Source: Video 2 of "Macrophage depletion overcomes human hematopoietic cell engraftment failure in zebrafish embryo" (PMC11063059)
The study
The authors label human blood cells with a lentivirus, inject them into zebrafish embryos and follow their fate by live imaging. The cells are either the leukaemia line Jurkat or cord blood CD34+ cells.

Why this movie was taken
It is part of the basic description of Jurkat cells after transplantation, at single-cell level. Jurkat cells carrying a nuclear form of eGFP (JK-GFP, green) were injected into the caudal vein of wild-type embryos at about 36 h post fertilization; the delay between injection and this movie is not stated. The field is the caudal hematopoietic tissue (CHT), a transient blood-forming site in the tail. Grey is the transmitted-light view of the unlabelled host. Embryos were anaesthetised, mounted laterally in agarose, rostral to the left, at 28 °C. Single panel; confocal, each frame a maximum projection of 3 planes 1 µm apart, 1 frame per 3 min; printed clock 00:00 to 00:48 (48 min). Scale bar 50 µm in the video legend (25 µm for the matching figure panel). An asterisk and an arrow mark cells the authors follow.

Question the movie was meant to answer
How do individual transplanted human cells behave in the CHT over time?

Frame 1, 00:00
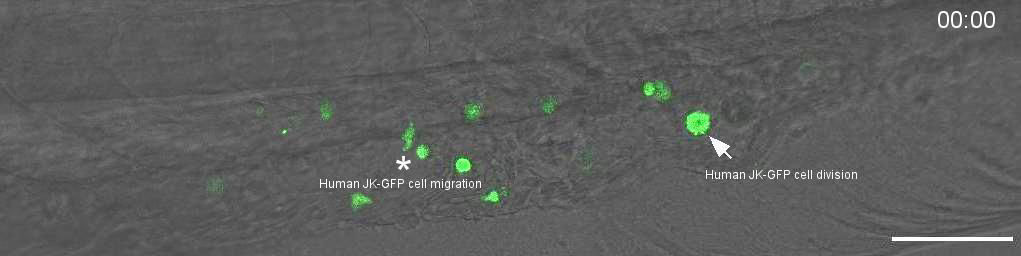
The caudal hematopoietic tissue is a temporary blood-forming niche in which venous endothelium, stromal cells and macrophages surround slow-flowing sinusoids. It normally lodges the embryo's own blood stem and progenitor cells and supports their expansion. Here it hosts human leukaemic T cells, delivered through the caudal vein into an embryo that has innate phagocytes but no mature adaptive immunity. The movie asks whether these cells merely lodge there or also move, divide or die, at 28 °C rather than their usual 37 °C.

About fifteen Jurkat cells or fragments are scattered through the tissue. Because the eGFP is nuclear, the shapes mainly report nuclei, and the cytoplasm and any protrusions are largely unseen. Some nuclei are round. The asterisk cell's is drawn out and irregular, as if squeezed through a narrow space, and another ventral one is wedge-shaped; both fit crawling or confinement, but one frame cannot show movement.

The arrowed cell's signal is large, bright and round, roughly 10 µm across, with a ragged edge and a small dimmer centre. It is probably already in mitosis: condensed chromosomes gathered in a prometaphase ring and seen end-on would look like this, provided the eGFP stays with chromatin. A swollen interphase or dying nucleus is not excluded from one frame. Small, compact bright bodies and specks might be dying cells or debris, although faint nuclei may simply lie out of focus.

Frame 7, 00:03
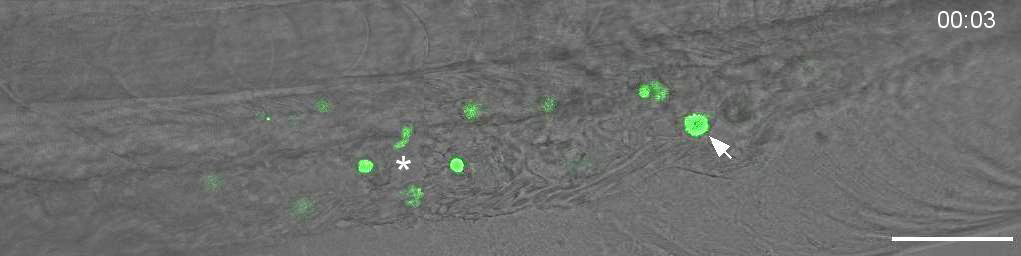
Several Jurkat cells are mobile within the niche while others stay anchored. The asterisk cell's nucleus changes from a ragged column to a thinner, bent rod whose ventral end now points rostrally. It has moved only a few micrometres, so this is mostly reshaping, probably as the cell presses the nucleus through a tight gap.

The round nucleus beside it and two ventral ones have left their places, and three appear farther rostrally. If these are the same cells, each covered roughly 23–33 µm in 3 min, about 8–11 µm/min. Their shared direction matches venous return toward the heart, so flow may be pushing or rolling them along vessel walls with pauses; free transport would be much faster. T cells can also crawl at this speed, averaging over 10 µm/min in lymph nodes (PMC4865483), and at one frame per 3 min their identities are uncertain.

The arrowed cell remains round and undivided. Its dimmer centre fills in only partly, as expected if a prometaphase ring of chromosomes is closing, although a slight focus change would look similar.

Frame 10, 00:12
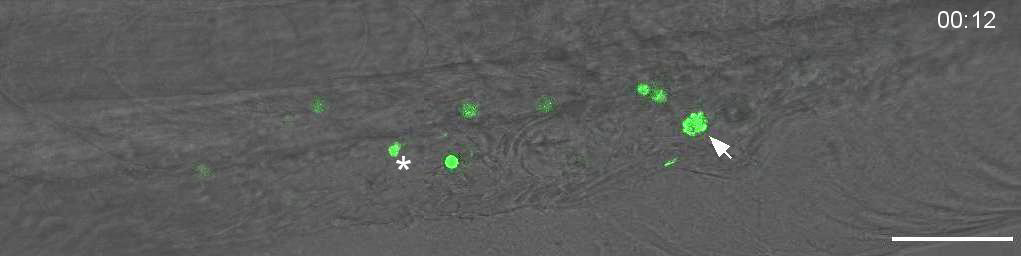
The asterisk cell is probably working its nucleus through a tight gap. The rod-shaped nucleus first straightens, then swells at its rostroventral end while a narrower tail trails behind, and by 00:12 it is a compact body with a small stub. The leading end hardly advances while the rear is drawn in by about 7 µm, as expected of a stiff nucleus pulled past a constriction; tilting out of the thin optical section could also shorten it.

A ventral Jurkat cell moves rostrally about 10 µm by 00:06 and 7 µm more by 00:09, changing shape as it slows, then fades from the section. A cell braking against the vessel wall and a crawling cell would both look like this, so the cause stays open. The round nucleus rostral to the asterisk is gone by 00:06, its fate unknown, while most dorsal cells stay anchored.

The arrowed cell stays put and round through 00:09, its centre filling in. At 00:12 its signal becomes clumped and stretches slightly along a rostroventral to caudodorsal axis. Mitosis remains the best reading, with the chromosomes about to separate or just starting to; apoptotic blebbing could also give a lobed outline, but it need not pick out one axis. A thin sliver of eGFP appearing ventral to it could be a squeezed nucleus or debris.

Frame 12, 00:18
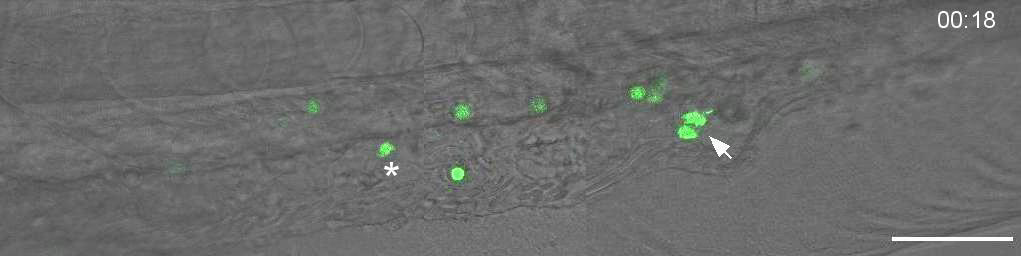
The arrowed Jurkat cell is dividing. Its clumped signal pinches into two touching lobes by 00:15 and two roughly equal masses, one dorsal and one ventral with centres about 6 µm apart, by 00:18. Death would more likely give uneven fragments. Separation within about 6 min fits anaphase and perhaps the start of cytokinesis, although without membrane or chromosome labels the exact stage is unclear. The division axis also swings toward dorsoventral, so the spindle or the whole cell rotates. A sliver now lies beside the dorsal mass; it may be debris or a protrusion, and whether it is the sliver seen about 30 µm away at 00:12 cannot be told.

The asterisk nucleus stays compact and becomes lumpy again. Most of its small rostral shift by 00:18 is shared by the anchored nuclei, so it reflects tissue drift more than migration. The bright round ventral cell instead shifts about 5 µm caudally and 5 µm ventrally relative to them, still round. Simple venous return toward the heart does not explain this, though currents in a branching venous plexus may run in other directions. One of the dorsal pair becomes faint and elongated, perhaps squeezing or leaving the section.

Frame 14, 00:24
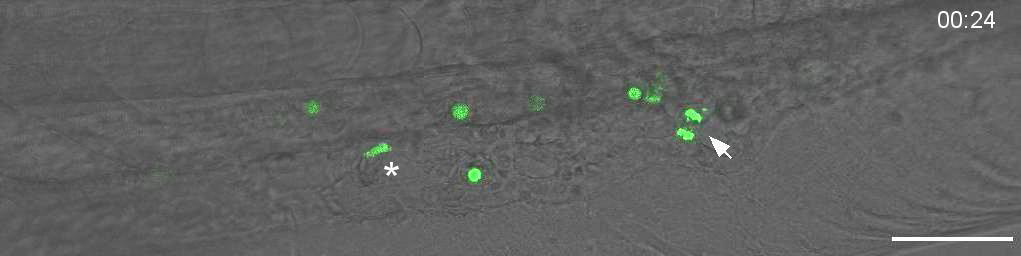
The arrowed Jurkat cell completes chromosome segregation, so this leukaemic cell can divide in the niche at 28 °C. Its two equal eGFP masses move from about 6 to 8 µm apart, and the faint signal still between them at 00:21 is gone by 00:24. They tighten into parallel bars across the division axis, as expected in late anaphase or telophase. Cytokinesis is probably under way, but the membrane is unseen. The dorsal sliver shrinks to a speck, more like debris.

The asterisk cell now elongates again, leading end first: its nucleus extends a rostroventral taper, then becomes a rod about 12 µm long. Its tip advances 5–6 µm while its rear barely moves and anchored nuclei hold still, so this is true deformation, probably slow crawling through a confined space.

The bright round ventral nucleus jumps about 7 µm caudally by 00:21, then nearly stops. Moving without changing shape, it may be carried passively, by local flow or perhaps inside an unlabelled phagocyte, rather than crawling.

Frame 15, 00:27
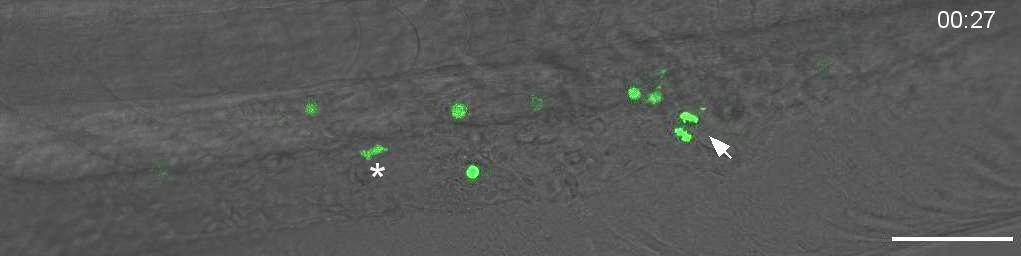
The dividing Jurkat cell has segregated its chromatin and is probably in telophase, with cytokinesis under way or finishing. Its two eGFP masses stay bright, narrow and bar-like, the dorsal one now slightly arched, so neither daughter has yet rebuilt a round interphase nucleus. They no longer move apart: their spacing goes from about 8 to 7.5 µm. Spindle elongation has therefore probably ended; a change this small may be the daughters settling against each other or the pair tilting in the thin section.

The asterisk cell's nucleus remains a lumpy rod and both its ends advance, carrying it nearly 2 µm rostrally beyond the shared drift. The step is small, but it adds to others in the same direction and brings the gain since 00:00 to roughly 10 µm, so the cell is migrating slowly and not only reshaping.

The caudal member of the dorsal pair, faint and elongated earlier, becomes brighter and more compact with a thin dorsal trail. Reshaping or return into focus fits better than death. The bright ventral nucleus stays round and nearly still.

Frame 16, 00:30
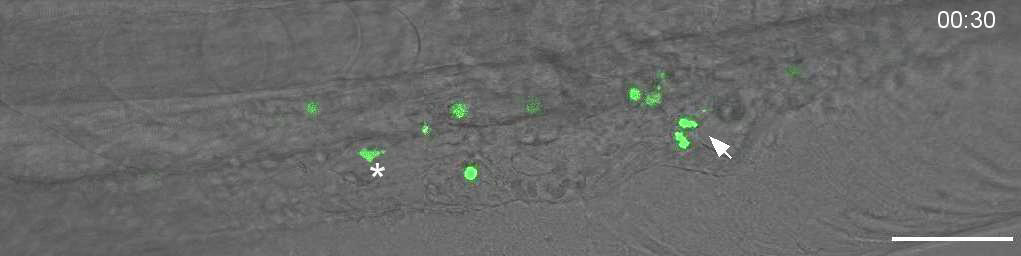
The two daughters of the dividing Jurkat cell are reorganising after chromosome segregation. The ventral chromatin mass turns so that the two are no longer parallel bars, and both look lumpier. Their spacing holds at about 7 µm, but the pair shifts roughly 2 µm ventrally while the neighbouring nuclei and speck barely move. Late telophase fits, with the daughters rotating as the spindle disassembles and the cells settle into the available space; neither has a round interphase nucleus, and abscission cannot be seen.

The asterisk cell's nucleus becomes a wedge with most of its mass at the rostroventral end. It shortens by less than 1 µm while both ends creep rostrally by about 1 µm, so the front gains volume and the rear follows. Such small steps have now carried it about 11 µm rostrally beyond tissue drift since 00:00, which fits slow crawling.

A small bright body, about 4 µm across, appears between the asterisk cell and the dorsal nuclei. The dorsal nuclei keep their brightness, so a general focus change is an unlikely cause; a fragment or a squeezed nucleus may have moved into the section or been carried there. A faint caudal nucleus appears about 11 µm rostral of an earlier one, possibly the same cell moving.

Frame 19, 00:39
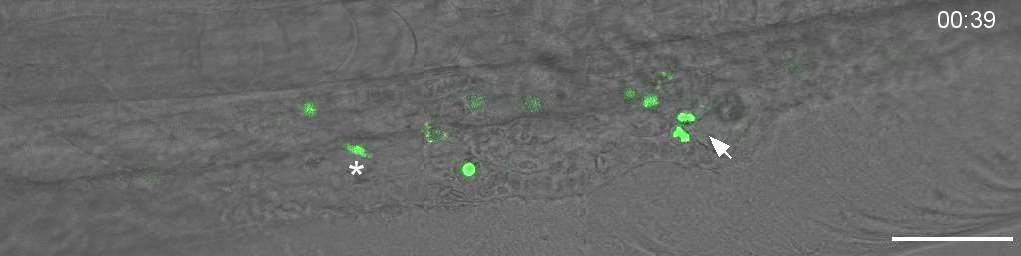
The asterisk Jurkat cell makes its largest single advance. Its nucleus flattens by 00:33, forms a dumbbell with a small leading knob at 00:36, and barely moves forward during this time; by 00:39 it is a smooth spindle, and both ends have advanced about 3–4 µm rostrally beyond tissue drift. Having crept forward in small steps before, the cell now pauses and then jumps. This fits a nucleus slipping through a constriction, probably pulled by actomyosin, although the gap itself is unseen.

A dorsal nucleus caudal to it dims while shifting about 7 µm caudally, mostly by 00:36, so movement is not uniformly rostral; it may also be leaving the section.

The small body stays compact through 00:33, then gives way to a faint, patchy signal about 8–10 µm across. Its peak halves while its summed signal stays about the same, as if the same eGFP were spread over a larger area. Break-up or spilling of the nucleus is therefore more likely than a second cell coming into focus; uptake by a phagocyte is also possible, but no phagocyte is labelled.

The daughters stay 7–8 µm apart with lobed, compact chromatin. More than 20 min after separation began, they have not regained round nuclei, perhaps because 28 °C slows mitotic exit.

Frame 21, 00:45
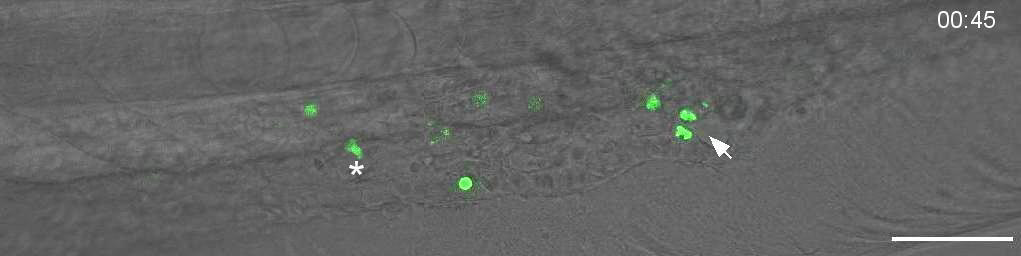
The asterisk Jurkat cell keeps the ground it gained but slows to a stop, and appears to reorient. By 00:42 its nucleus broadens at the front and turns dorsally. By 00:45 the caudal tail has been drawn in about 4 µm since 00:39, leaving a shorter, steeper body while anchored nuclei barely move. The cell is probably retracting its rear and probing a new direction, as in stop-and-go crawling, though tilt could add to the shortening.

The bright ventral body jumps about 6 µm ventrally by 00:42, then stops, still round. Such steps without deformation again suggest passive carriage. At about 6 µm across it is no smaller than the anchored nuclei and has not shrunk or broken up, so nothing here marks it as dying; it could be an intact cell nudged by flow, or one held by an unlabelled phagocyte.

The patchy signal near the asterisk cell thins into separate specks. This favours a disintegrating or digested cell over an intact nucleus coming into focus, although neither host uptake nor death is directly visible.

The daughters stay about 7 µm apart, still compact and lobed. The rostral member of the dorsal pair, already dimmer at 00:39, fades from view, possibly by leaving the section.

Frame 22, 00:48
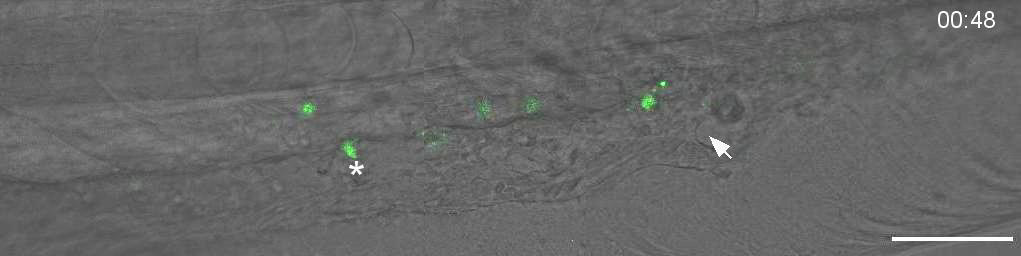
The two daughter cells disappear from the imaged section together, so the movie ends without showing their fate. Both chromatin masses were bright and compact at 00:45 and are gone by 00:48, as are the small speck beside them and the round ventral body. Simultaneous death is unlikely, because it would probably leave fragments or haze. The loss is local: the dorsal nuclei keep most of their brightness and the dorsal tissue looks unchanged, which argues against a large focus change across the whole field. The ventral and caudal tissue changes texture instead, and a round unlabelled body caudal to the pair sharpens. A local shift or tilt of the ventral tissue could have carried these cells out of the thin section, or they may have been swept away in the circulation; the frames cannot separate the two. The division is still well supported, but return to round interphase nuclei was never seen.

The asterisk cell remains compact and shifts rostrally only about 2 µm, roughly half of it shared with nearby nuclei, so it is nearly pausing after its earlier advance. The patchy signal becomes fainter and more diffuse, while a small dorsal body brightens.

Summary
The caudal hematopoietic tissue, a niche for the embryo's own blood progenitors, holds transplanted Jurkat cells that behave differently from one another. Most dorsal nuclei stay anchored, sharing a slow rostral tissue drift, although one shifts about 10 µm caudally after 00:30. Several ventral nuclei leave their places by 00:03, and one moves rostrally with decreasing steps before fading by 00:12.

The asterisk cell moves rostrally in small steps while its nucleus extends and shortens, gaining about 11 µm beyond tissue drift by 00:30. It pauses until 00:36, makes its largest step at 00:36–00:39, then shortens and nearly stops. It ends about 17 µm rostral beyond drift. Crawling through narrow gaps is the likely explanation.

The arrowed cell stays rounded until 00:09, becomes clumped and slightly elongated at 00:12, splits its chromatin into two masses by 00:15–00:18 and completes separation by 00:24. Both daughters remain compact until 00:45 and are gone from the section by 00:48, together with the round ventral body, while the dorsal nuclei remain. A small body near the asterisk cell becomes patchy by 00:36–00:39 and then disperses, possibly by cell death.

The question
The movie answers partly. Individual Jurkat cells can divide, change shape and move, or stay lodged over 48 min. Division is the clearest result: one rounded cell at 00:00–00:09 becomes two equal chromatin masses by 00:18–00:27. Migration of the asterisk cell is well supported by 00:00, 00:27 and 00:39, because its movement exceeds that of anchored nuclei. Active crawling is inferred, since protrusions and vessel walls are unlabelled. Cytokinesis and daughter fate are not shown, and death or uptake by host cells remains uncertain. One division and one followed migrating cell in one embryo cannot give frequencies.

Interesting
1. The eGFP stays largely with chromatin through division, so the ragged ring at 00:00 was probably condensed chromosomes in prometaphase. The daughter masses hardly expand for about 30 min after splitting begins (00:15–00:45), perhaps because 28 °C slows mitotic exit; a human colon cancer line grows more slowly at 34 than at 36 °C in zebrafish (PMC5748948). Low to moderate confidence; compare division timing at 28, 34 and 37 °C with membrane and envelope markers.

2. The asterisk nucleus changes shape repeatedly, and its biggest step follows a pause, so nuclear stiffness may limit passage through the niche. Lamin A/C is known to hinder passage through confining channels (PMC9376816). High confidence in the stepwise movement, low in the cause; image faster and deeper with labelled endothelium, then alter lamin A/C or inhibit myosin II.

3. The smooth, round ventral body moves in steps without deforming, caudally and ventrally by 00:21 and ventrally again at 00:42. It keeps the size of an ordinary nucleus, so it may be a cell nudged by flow, or one carried inside a macrophage. Low confidence; use macrophage and endothelial reporters with a caspase or annexin V probe.

